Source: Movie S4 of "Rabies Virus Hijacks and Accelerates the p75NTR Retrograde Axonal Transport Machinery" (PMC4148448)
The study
The authors use live imaging of cultured mouse sensory neurons to compare how fluorescent rabies virus and nerve growth factor (NGF), a natural ligand of the receptor p75NTR, behave at axon tips and along axons.

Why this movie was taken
It is the NGF part of the comparison at the axon tip. Dorsal root ganglion explants from E12.5–13.5 ICR mouse embryos were grown for about 48 h on glass, then given NGF linked to quantum dots (Qdot 605). No virus is mentioned for this movie. Fluorescent NGF particles (the yellow spots, as far as can be judged; the caption names no colour) are laid over a grey bright-field image of the neuron tip. Fluorescence is by TIRF, which lights only a thin layer at the basal surface next to the glass, so a particle's signal weakens as it moves away from that layer. The white arrow was added by the authors. Single panel, 100× lens, 1 frame per second, clock from 0 to 110 s. Scale bar 5 µm.

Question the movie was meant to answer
How do NGF particles behave at the axon tip over time, in position and in brightness?

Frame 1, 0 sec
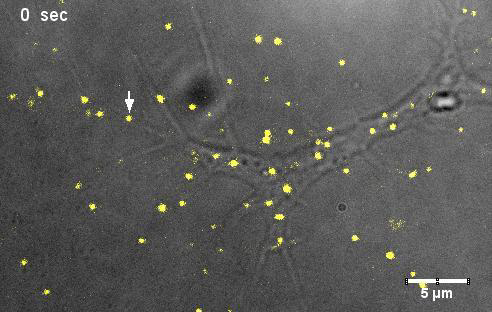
The system is the growing tip of an embryonic sensory axon, the end that finds NGF in target tissue. In bright field, the axon shaft widens into a branched growth cone, a flattened region with granular contents, probably vesicles and other organelles, and slender filopodia reaching several micrometres beyond it. From other work, NGF binds p75NTR and TrkA on this membrane. Bound receptors can diffuse, be drawn rearward with actin flow, and enter by endocytosis, after which dynein carries NGF-containing endosomes along microtubules to the cell body, where the signal supports survival and gene expression.

The movie tests the early steps: whether NGF stays put, moves along filopodia toward the growth cone, or leaves the basal membrane. Inward movement would show as dimming in TIRF, although quantum dots also blink.

At the start, NGF-Qdot particles already lie over the growth cone, its branches and the axon shaft, consistent with receptor binding, but one frame cannot separate surface from internalised ligand. Many others lie away from any visible process, probably stuck to the glass or on filopodia too thin to resolve. The arrowed particle sits about 5 µm beyond the growth cone body, among faint filopodia, so it is probably on one, still far from the axon.

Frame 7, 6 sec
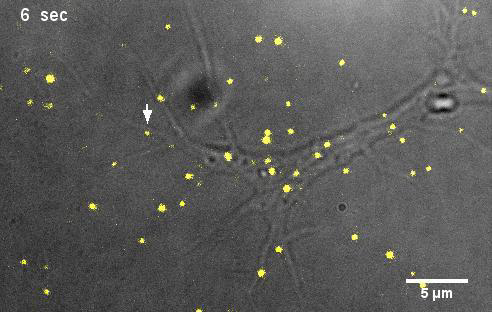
The arrowed NGF particle moves toward the growth cone but in an irregular way, which fits ligand on a receptor diffusing in the filopodial membrane better than steady cargo transport. It ends about 2 µm closer to the growth cone, along a line that matches a faint filopodium. On the way it slips back nearly 0.8 µm between 2 and 3 s, apparently leaps about 1.7 µm inward by 4 s, and slips back slightly again. The authors' arrow is absent at 4 s, so that leap depends on linking the spots correctly. Steps that large and reversible are faster than typical retrograde actin flow, so flow or a motor could at most add an inward bias. Its signal dims and recovers within seconds, so it gives no evidence of uptake.

The particles now fall into two populations. Many off the cell hold exactly the same position, so they are probably stuck to the glass. Others, on the growth cone's lower branches and beyond its leading side, change place every second, too fast to follow individually. A few within the growth cone stay put, perhaps anchored or beneath it on the glass. The growth cone itself barely changes shape, so its advance cannot explain the movement.

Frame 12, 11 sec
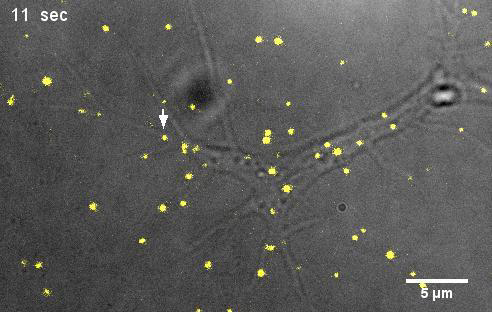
The arrowed NGF particle drifts about 1.4 µm further toward the growth cone, now without a clear backward step, then almost stalls. It covers roughly 0.5 µm per second at first but hardly moves from 9 to 11 s. Slowing near the filopodium's base could reflect brief trapping of the receptor complex, or chance in a random walk. Five seconds cannot separate biased diffusion from active pulling, although the early pace still exceeds typical actin flow.

A second particle, if it is the same one each second, shuttles along a neighbouring faint filopodium. It advances, falls back by nearly 1 µm, then jumps more than 2 µm inward, supporting diffusion along the filopodial membrane. By 10 to 11 s, NGF particles also appear where filopodia meet the growth cone, but their route there is not resolved.

The arrowed particle brightens at 7 s and then dims but stays visible, so uptake is not shown. The growth cone outline changes little.

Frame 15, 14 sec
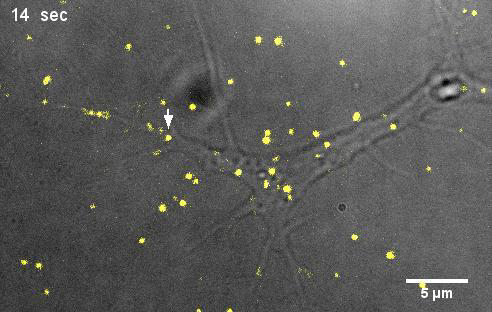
The arrowed NGF particle has slowed to a creep, moving only about 0.3 µm toward the growth cone in 3 s with no clear backward step. At roughly 0.1 µm per second, this is close to the retrograde flow measured in sensory growth cone lamellipodia, about 0.08 µm per second (PMC4713067), so its receptor may now be coupled to actin. Three seconds are too few to exclude brief confinement in the membrane. It brightens at 13 s and then dims, but stays visible.

Farther out, one NGF particle holds its place on the line of a faint filopodium, where a spot also sat in the first seconds. At 14 s a streak about 2 µm long runs through it along that line, probably a mobile complex diffusing quickly past a held one during the exposure. Slow and fast states therefore probably share this path.

The NGF particles at the filopodia–growth cone junction are gone by 13 s, and one appears deeper in the growth cone at 14 s, but the two cannot be linked. A stationary particle off the cell also dims sharply, probably by blinking, showing why dimming alone cannot establish uptake.

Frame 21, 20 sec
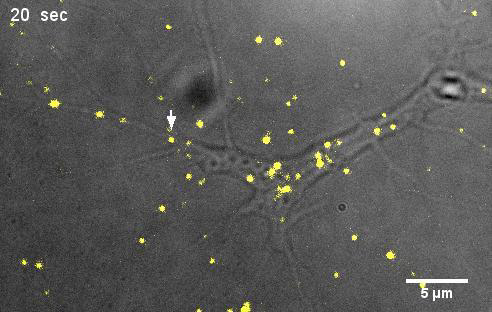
The arrowed NGF particle is now almost held in place near the filopodium's base. It creeps only about 0.3 µm inward in 6 s, roughly 0.05 µm per second, with most of that before 17 s and almost none afterward. It stays visible throughout, so it shows no sign of leaving the basal membrane. A receptor weakly coupled to actin or confined in the membrane would behave like this.

A second NGF particle lingers 0.6–0.9 µm from it from 16 to 18 s, then is lost there. A bright particle appears on the growth cone's leading branch at 19 s, but the two cannot be linked. The filopodium's base may be a place where complexes pause.

Farther out, the streak has passed by 16 s and the held particle is left in the same place as before, unmoved through 20 s. It was there before the streak, so it is not a fast complex that became trapped. It may be anchored on the filopodium or stuck to the glass beneath it.

NGF within the growth cone keeps rearranging, with clusters in its centre and at the axon neck by 20 s. Whether these are surface or internalised is unresolved.

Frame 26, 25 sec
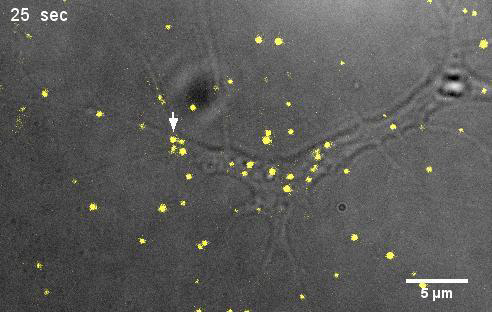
NGF now gathers at the filopodium's base, where the arrowed particle remains almost stalled, creeping inward only about 0.2 µm in 5 s. About 2 µm further in, over the tip of the leading branch, NGF signal spreads into a streak about 1.4 µm long at 21 s, which breaks up by 22 s. More appears beside the arrowed particle at 24 s, and by 25 s several spots lie within about 1.2 µm of one another. This strengthens the idea of a pausing place, but repeated transient capture or chance crowding fits as well as stable receptor clustering. The arrowed signal persists, so uptake is still not shown.

Farther out, another NGF particle jitters until 23 s, then apparently runs about 1.7 µm inward along the same filopodium in 2 s, passing through a faint smear at 24 s. Probably its receptor switched to fast diffusion, since this outpaces typical actin flow.

Within the growth cone, two central spots stay fixed while others rearrange; no sustained transport into the axon is resolved.

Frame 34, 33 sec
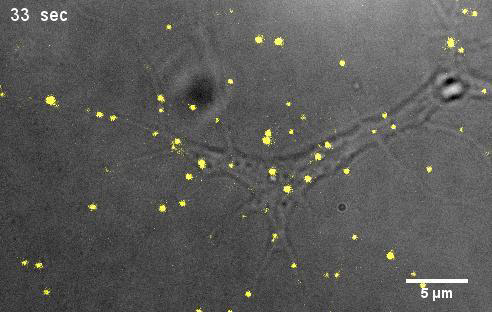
The arrowed NGF particle keeps creeping inward at the filopodium's base, about 0.3 µm in 8 s. Since 14 s its small steps add up to roughly 0.8 µm in one direction, with no clear return. Slow directed movement, perhaps coupled to actin flow, now fits better than confinement to one spot. Most of its neighbours disperse at once: by 26 s only one weaker spot remains about 0.7 µm away, so the earlier gathering was brief capture or crowding rather than a stable receptor cluster. At 33 s ragged signal beside the arrowed particle comes from this companion and a faint smear; the particle itself stays bright, so nothing suggests uptake.

NGF particles now line up along one filopodium reaching about 10 µm beyond the base. Some spots assigned to the glass may therefore be held on this filopodium instead. Its outermost bright particle shifts about 2 µm inward between 29 and 30 s, then slips back, supporting diffusion.

A bright particle appears inside the leading branch at 33 s, but its origin is unresolved. NGF at the axon neck accumulates at 30–32 s and then thins, without resolved transport into the axon.

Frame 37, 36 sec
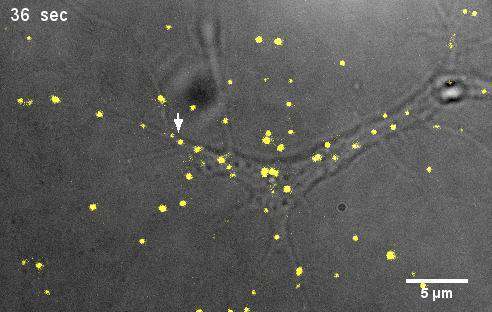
The arrowed NGF particle quickens, moving about 0.3 µm inward in 3 s, roughly 0.1 µm per second and again near the retrograde flow of sensory growth cones. Renewed coupling to actin is plausible, and the unbroken inward direction speaks against confinement at the filopodium's base. Its companion touches it at 34–35 s, making the joint signal bright; at 36 s the arrowed spot stands alone and smaller, too briefly to suggest uptake.

Farther out on the same line, one NGF particle holds still while spots on either side of it appear, vanish or shift, so trapped and mobile complexes share this path. In the leading branch, the bright particle seen at 33 s is lost by 35 s, and at 36 s several spots occupy the branch. This suggests fast redistribution, though identities cannot be followed.

Just beyond the growth cone's margin, a particle appears at 34 s and stays within about 0.3 µm to 36 s, perhaps newly landed from the medium. Another, off the cell, shines again at 34 s exactly where one sat earlier, as expected of a blinking quantum dot. Sudden appearances on the growth cone could therefore be fresh binding or blinking rather than delivery along filopodia.

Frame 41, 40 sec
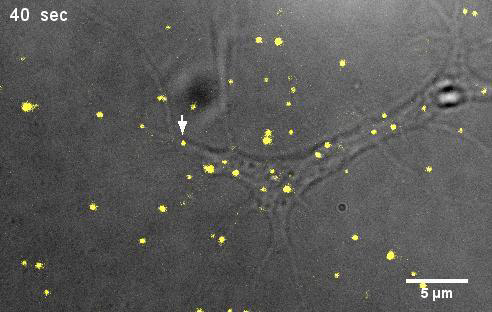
The arrowed NGF particle creeps on along the filopodium's base, about 0.3 µm inward in 4 s, or 0.07 µm per second, still one-way and within the range of growth cone actin flow. It dims at 37 s but recovers by 39 s, so uptake remains unshown, and its neighbours at the base are gone by 38 s, leaving it alone.

In the growth cone's centre, bright NGF signal shifts each second, stretches into a streak about 2 µm long at 39 s, and is reduced to faint specks at 40 s. The complexes may have diffused apart, blinked off or left the basal membrane; the streak just beforehand makes dispersal plausible. A bright particle beside them does not move, so it is probably anchored.

Below the growth cone, one NGF particle appears to shift about 1.8 µm outward between 38 and 39 s, then nearly stops, so movement is not uniformly inward. Another, stationary until 39 s, is dark at 40 s with a faint smear nearby. Blinking explains this as well as release from a trap.

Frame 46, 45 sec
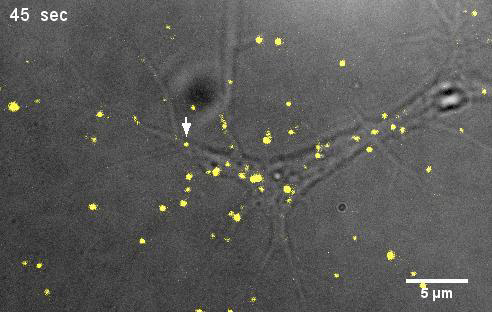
The arrowed NGF particle creeps another 0.25 µm inward in 5 s and stays compact. Its signal is now roughly a third weaker than before 36 s, while particles fixed to the glass keep their brightness. The membrane may be lifting from the basal layer where the filopodium joins the growth cone, or the particle may be starting to enter; blinking also lowers the average, so uptake remains unshown.

In the growth cone's centre, bright NGF signal returns at 41 s and persists through 43 s. The loss at 40 s was therefore brief, which weakens uptake as its explanation, though fresh arrivals could replace lost complexes. A bright particle in the leading branch probably shifts about 1.4 µm toward the centre between 43 and 45 s, but a second spot beside it at 44 s makes its identity uncertain.

Below the growth cone, the stationary particle lost at 40 s shines again at 43 s in exactly the same place, so it blinked rather than left, and may sit on the glass. Mobile NGF spots shift along a faint filopodium linking that region to the growth cone.

In the axon, a bright particle appears at 41 s, apparently moves about 1 µm toward the tip, then vanishes; no sustained transport toward the cell body is resolved.

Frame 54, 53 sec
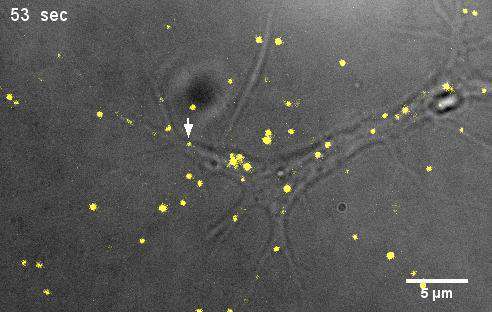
The arrowed NGF particle slides on where the filopodium enters the growth cone, only about 0.25 µm inward in 8 s, roughly 0.03 µm per second. It is the slowest stretch since 25 s, so any coupling to actin flow is probably partial or intermittent. Its own signal stays on the weaker side and dips at 51–53 s without lasting loss. A second NGF particle shows up within about 1 µm of it at 46 s and again at 50 s but is gone in between and by 52 s, so complexes pass this site without clustering stably.

In the growth cone, bright NGF signal shifts from the centre to the leading branch, thins out by 48–49 s, and regroups there from 50 s as several spots by 53 s, perhaps drifting back toward the centre. On the lower branch, a particle moves about 0.7 µm outward from 50 to 53 s, which rearward flow alone cannot explain; membrane diffusion could.

A thick process beside the growth cone swings sideways by about 2–3 µm, yet a particle beside it at 45 s stays behind, so that one is probably stuck to the glass. Below the cone, another process becomes clearer next to mobile NGF, supporting a filopodial path there.

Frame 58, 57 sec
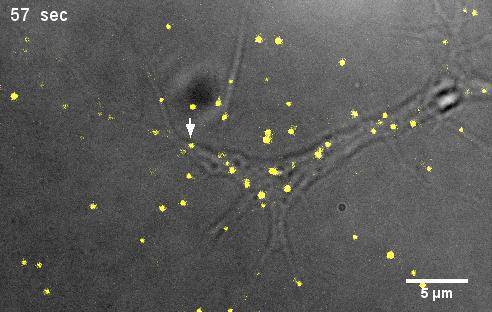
The arrowed NGF particle keeps creeping inward, about 0.2 µm in 4 s, as it reaches the leading branch. Its signal almost disappears at 54–55 s and returns at 56 s in nearly the same place, so the loss is probably blinking or a brief lift from the basal layer rather than lasting uptake. Other NGF signal again comes and goes within about 1 µm of it.

NGF gathered in the leading branch breaks up quickly, stretching into a streak at 54 s and then separating into spots. A bright particle, if correctly linked, moves about 2.5 µm into the growth cone's centre in uneven steps with a sideways turn, suggesting membrane diffusion rather than steady motor transport. A central spot near its endpoint stays fixed.

The thick neighbouring process swings about 2 µm further, mostly by 55 s, and two bright particles appear at its base at 57 s; whether it delivered them is unresolved. Axonal spots rearrange without resolved transport toward the cell body.

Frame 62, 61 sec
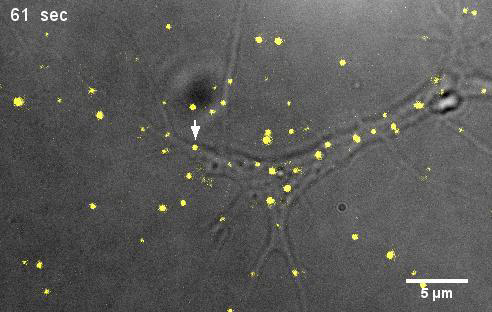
The arrowed NGF particle now moves faster and more evenly, about 0.35 µm inward in 4 s, roughly 0.09 µm per second. Its small steps all run the same way, bringing it into the tip of the leading branch. This is two to three times its recent creep and again near reported retrograde actin flow, so renewed coupling to actin is plausible; release from confinement also fits. It is dim at 58 s but compact and bright by 61 s, giving no sign of uptake. Two bright spots flash up 1–2 µm behind it at 58 s, but NGF there remains outside, so not all complexes advance together.

Elsewhere NGF stays highly mobile. The central growth cone signal is bright at 58 s, smeared at 59 s and regrouped by 60 s, while two central spots stay fixed. The lower process resolves into a fork with NGF on both arms at 61 s, strengthening the earlier idea of a membrane path there. Axonal spots rearrange without resolved transport toward the cell body.

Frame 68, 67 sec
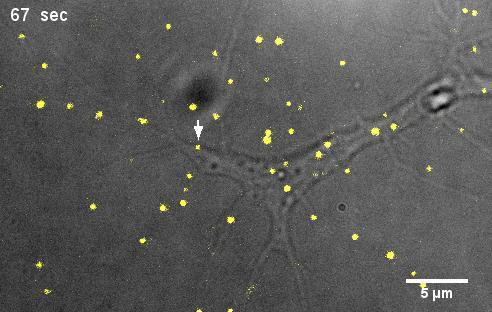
The arrowed NGF particle returns to its slow creep at the leading branch's tip, moving about 0.2 µm inward in 6 s, so the faster run before 61 s was brief. It nearly fades at 65 s, recovers somewhat by 66 s, and remains weaker at 67 s. Uptake is still not shown.

A second particle lies 0.6 µm outside it at 64 s; signal then appears about 2 µm and 3 µm inside it at 65 and 66 s. If these are one particle, it passed the arrowed one freely, so the hold is probably on individual receptor complexes rather than a barrier across the membrane.

Farther out, the outermost bright NGF particle advances about 1.8 µm inward in jumps separated by pauses, as expected from diffusion with transient trapping. On a lower branch, another steps outward at 65 s, then moves about 1.6 µm inward by 67 s, again reversing. Central signal regroups at 64–66 s and thins at 67 s.

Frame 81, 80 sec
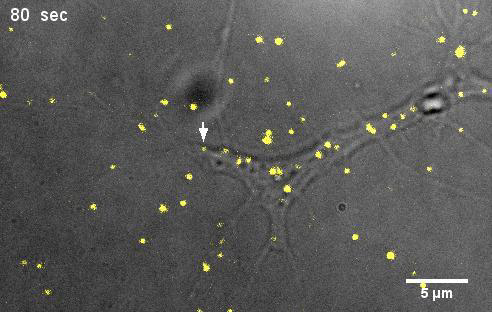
The arrowed NGF particle advances along the leading branch's tip and then stops: about 0.4 µm inward by 71 s, then barely 0.1 µm in the next 9 s. The first pace, about 0.1 µm per second, resembles retrograde actin flow, so coupling to actin may be intermittent. Confinement with occasional release fits less well, because every advance has run the same way. The particle flickers but is mostly compact at 72–76 s, is faint at 78 s, partly recovers at 79 s and is faint again at 80 s. Previous dips recovered, so uptake is still not shown.

Free complexes travel both ways. The outermost bright NGF particle, if correctly linked, moves about 2.4 µm outward by 71 s, undoing its recent advance. NGF on a lower filopodium also ends about 4 µm farther out, though its identity is uncertain. Diffusion explains this better than inward transport.

Central NGF disperses and regroups while one bright spot stays fixed. Signal also recurs near the lower process's fork, perhaps another pausing site. More spots line the axon by 80 s, without resolved transport toward the cell body.

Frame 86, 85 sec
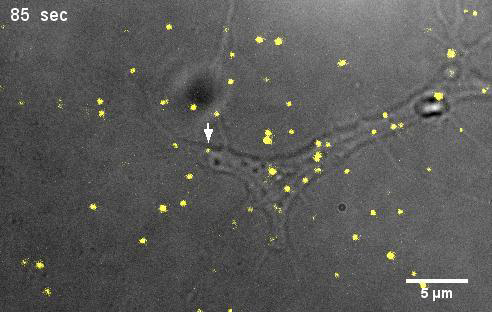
The arrowed NGF particle resumes its inward movement, advancing about 0.45 µm along the leading branch's edge. Almost all of this falls between 81 and 84 s, at a little over 0.1 µm per second with every step inward, before it pauses again. Another run near the speed of retrograde actin flow strengthens intermittent coupling to actin, since release from confinement alone should not keep the same direction. A dark granule just inside the branch barely moves meanwhile, so the branch is not simply carrying the particle back. It stays weak, less than half as bright as before 36 s, but visible, so the dimming at 78–80 s was not completed uptake.

Mobile complexes leave the rest of the leading branch: the spots there at 80 s are gone a second later and do not return. Several spots gather near the axon neck by 85 s, but the two groups cannot be linked. Two bright central spots remain fixed.

Below the growth cone, NGF lines up along an oblique filopodium at 81 s and then redistributes, supporting a membrane path. More NGF appears along the thick neighbouring process, suggesting it also carries receptors. No sustained transport toward the cell body is resolved.

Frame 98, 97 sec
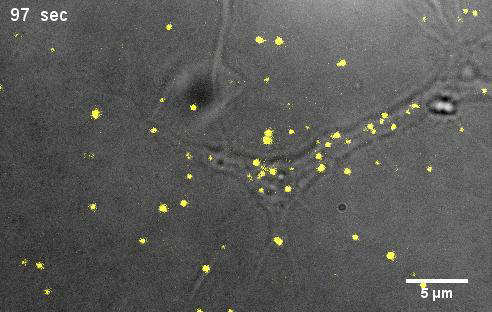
The arrowed NGF particle finally drops out of sight, the strongest hint yet that it leaves the basal membrane. It creeps about 0.2 µm to 89 s and brightens briefly at 88–89 s. It then vanishes at 90 s, shows faintly at 91 s and more faintly at 92 s, and is undetectable there from 93 s. Coming after a long decline that fixed particles do not share, this fits withdrawal from the basal layer, by uptake or by lifting of the branch's rim; blinking or renewed diffusion remains possible. Weak NGF signal appears about 0.5 µm further into the branch tip at 95 and 97 s, and could be the same particle after moving. The authors' arrow has gone by 97 s, so its identity is now uncertain.

The lower process's fork retains NGF throughout, and the signal there becomes much brighter at 95 and 97 s, supporting a trapping site; a second complex may have joined. Nearby, a particle appears to move about 1 µm outward along an oblique filopodium, again favouring diffusion.

NGF also gathers in the growth cone's centre after 91 s around two fixed spots. More spots line the axon, several unmoving, but transport toward the cell body remains unresolved.

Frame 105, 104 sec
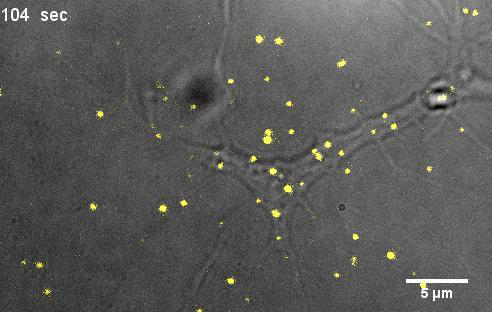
The fork of the lower process now loosens its hold, as expected of a reversible trap. Its enlarged NGF signal separates into two spots about 0.5 µm apart at 98 s, supporting the earlier guess that a second complex had joined. One weaker spot stays at the fork. A bright particle appears about 2 µm nearer the growth cone at 104 s, possibly the departed complex, but fainter signals in between cannot be linked securely.

The weak NGF signal in the leading branch's tip holds position to 100 s, is lost by 102 s, then spots appear around 1 µm away at 103–104 s. If this is the formerly arrowed particle, its loss at 93 s was not lasting uptake, and it now diffuses again.

Central and axon-neck signals disperse and regroup around two fixed spots. NGF also lies along a curved margin emerging beside the neighbouring process, probably thin spreading membrane. Fewer spots line the axon, without resolved transport toward the cell body.

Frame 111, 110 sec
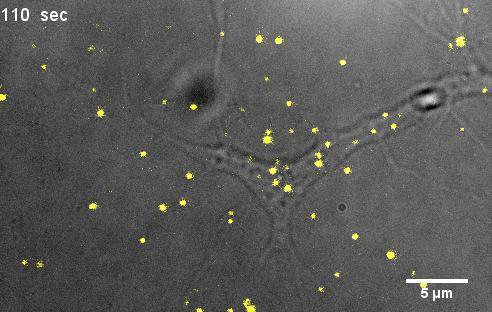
The lower process releases its remaining NGF: the bright particle near the growth cone is gone from its place by 105 s, and the weaker one at the fork fades from 107 s and is undetectable by 109–110 s. This fits reversible trapping, though blinking or uptake could also end the signal. NGF in the leading branch's tip clusters at 105 s and vanishes by 106 s. A faint spot appears there at 109 s and is lost again, so the formerly arrowed particle's fate stays unknown.

Between the growth cone's centre and the axon neck, NGF spreads into a line of spots and a streak at 107 s, then regroups, while two central spots never move. A refractile swelling in the axon shifts about 0.9 µm toward the tip, mostly after 106 s, without visible NGF following it.

Over the movie, most mobile NGF complexes diffuse both ways and pause. The arrowed one behaved differently after 14 s: it drifted steadily inward, perhaps with actin flow, while its signal declined until it was lost. Uptake would fit that sequence but is not established, and no transport toward the cell body is resolved.

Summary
The sensory growth cone displays NGF receptors on its membrane, and labelled NGF probes how they move. Most mobile complexes alternate between fast, reversible diffusion and pauses. The arrowed one first moves irregularly inward along a faint filopodium for about 3.4 µm in 11 s, slipping back on the way. From 14 to 89 s it changes mode: it drifts about 3.7 µm further, from the filopodium's base to the edge of the leading branch. It averages 0.05 µm per second with no backward step beyond measurement error. Its pace varies, near 0.1 µm per second at 33–36, 67–71 and 81–84 s and almost zero at 17–23 and 71–80 s. A granule inside the branch shifts only about 0.7 µm inward, so retraction of the branch does not explain this. The particle dims along the way and is undetectable at its place from 93 s, about 7 µm from its start.

Other complexes move both inward and outward. Some pass the filopodium's base within seconds, while one site at the lower process's fork keeps NGF for about 30 s. NGF in the growth cone's centre repeatedly disperses and regroups, and fixed spots there may be anchored or on the glass. From other work, NGF bound to its receptors is endocytosed and carried to the cell body. Neither step is resolved here.

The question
Largely answered for one particle. For position, the arrowed NGF particle moves from a filopodium to the growth cone's leading branch, first by reversible jumps and then by slow, one-way drift (0, 25, 45 and 80 s). It is one selected particle; others reverse or move outward, so inward travel is not a general rule here.

For brightness, its signal flickers (54–56 and 65–66 s) but also declines. It falls to about two-thirds after 36 s and to less than half by 78–90 s. It brightens briefly at 88–89 s and is lost between 90 and 93 s. Particles fixed to the glass keep their brightness, so bleaching or focus does not explain the decline. The overlay is thresholded, so these fractions are rough. Dimming during inward movement is what uptake would look like in TIRF, but the growth cone's rim lying higher than the filopodium, blinking, or diffusion after 90 s fit too. Fixed particles also go dark for seconds and return. Internalisation is therefore suggested but not shown.

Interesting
1. The arrowed NGF complex switches from reversible motion to steady inward drift. Its speed is within the range of retrograde flow in sensory growth cone lamellipodia, about 0.08 µm per second (PMC4713067). Its receptor may couple intermittently to actin. Confident of the switch and direction, unsure of the cause. Image actin speckles alongside NGF, then slow the flow with blebbistatin or low-dose cytochalasin.

2. Complexes pause at the filopodium's base and the lower process's fork, then disperse (24–26 and 98–110 s). These could be membrane or cytoskeletal traps, or endocytic sites. Fairly sure of the pausing; chance crowding remains possible. Map dwell times over many cells with labelled clathrin, p75NTR and TrkA.

3. A refractile swelling in the axon shifts about 1.5 µm sideways by 25 s, then roughly 2 µm, mostly toward the tip, by 110 s, without visible NGF following. It could be a large organelle or a varicosity moved by axon tension, or attached debris. Sure of the movement, unsure of its identity. Label mitochondria, lysosomes and membrane, and disrupt microtubules or myosin.

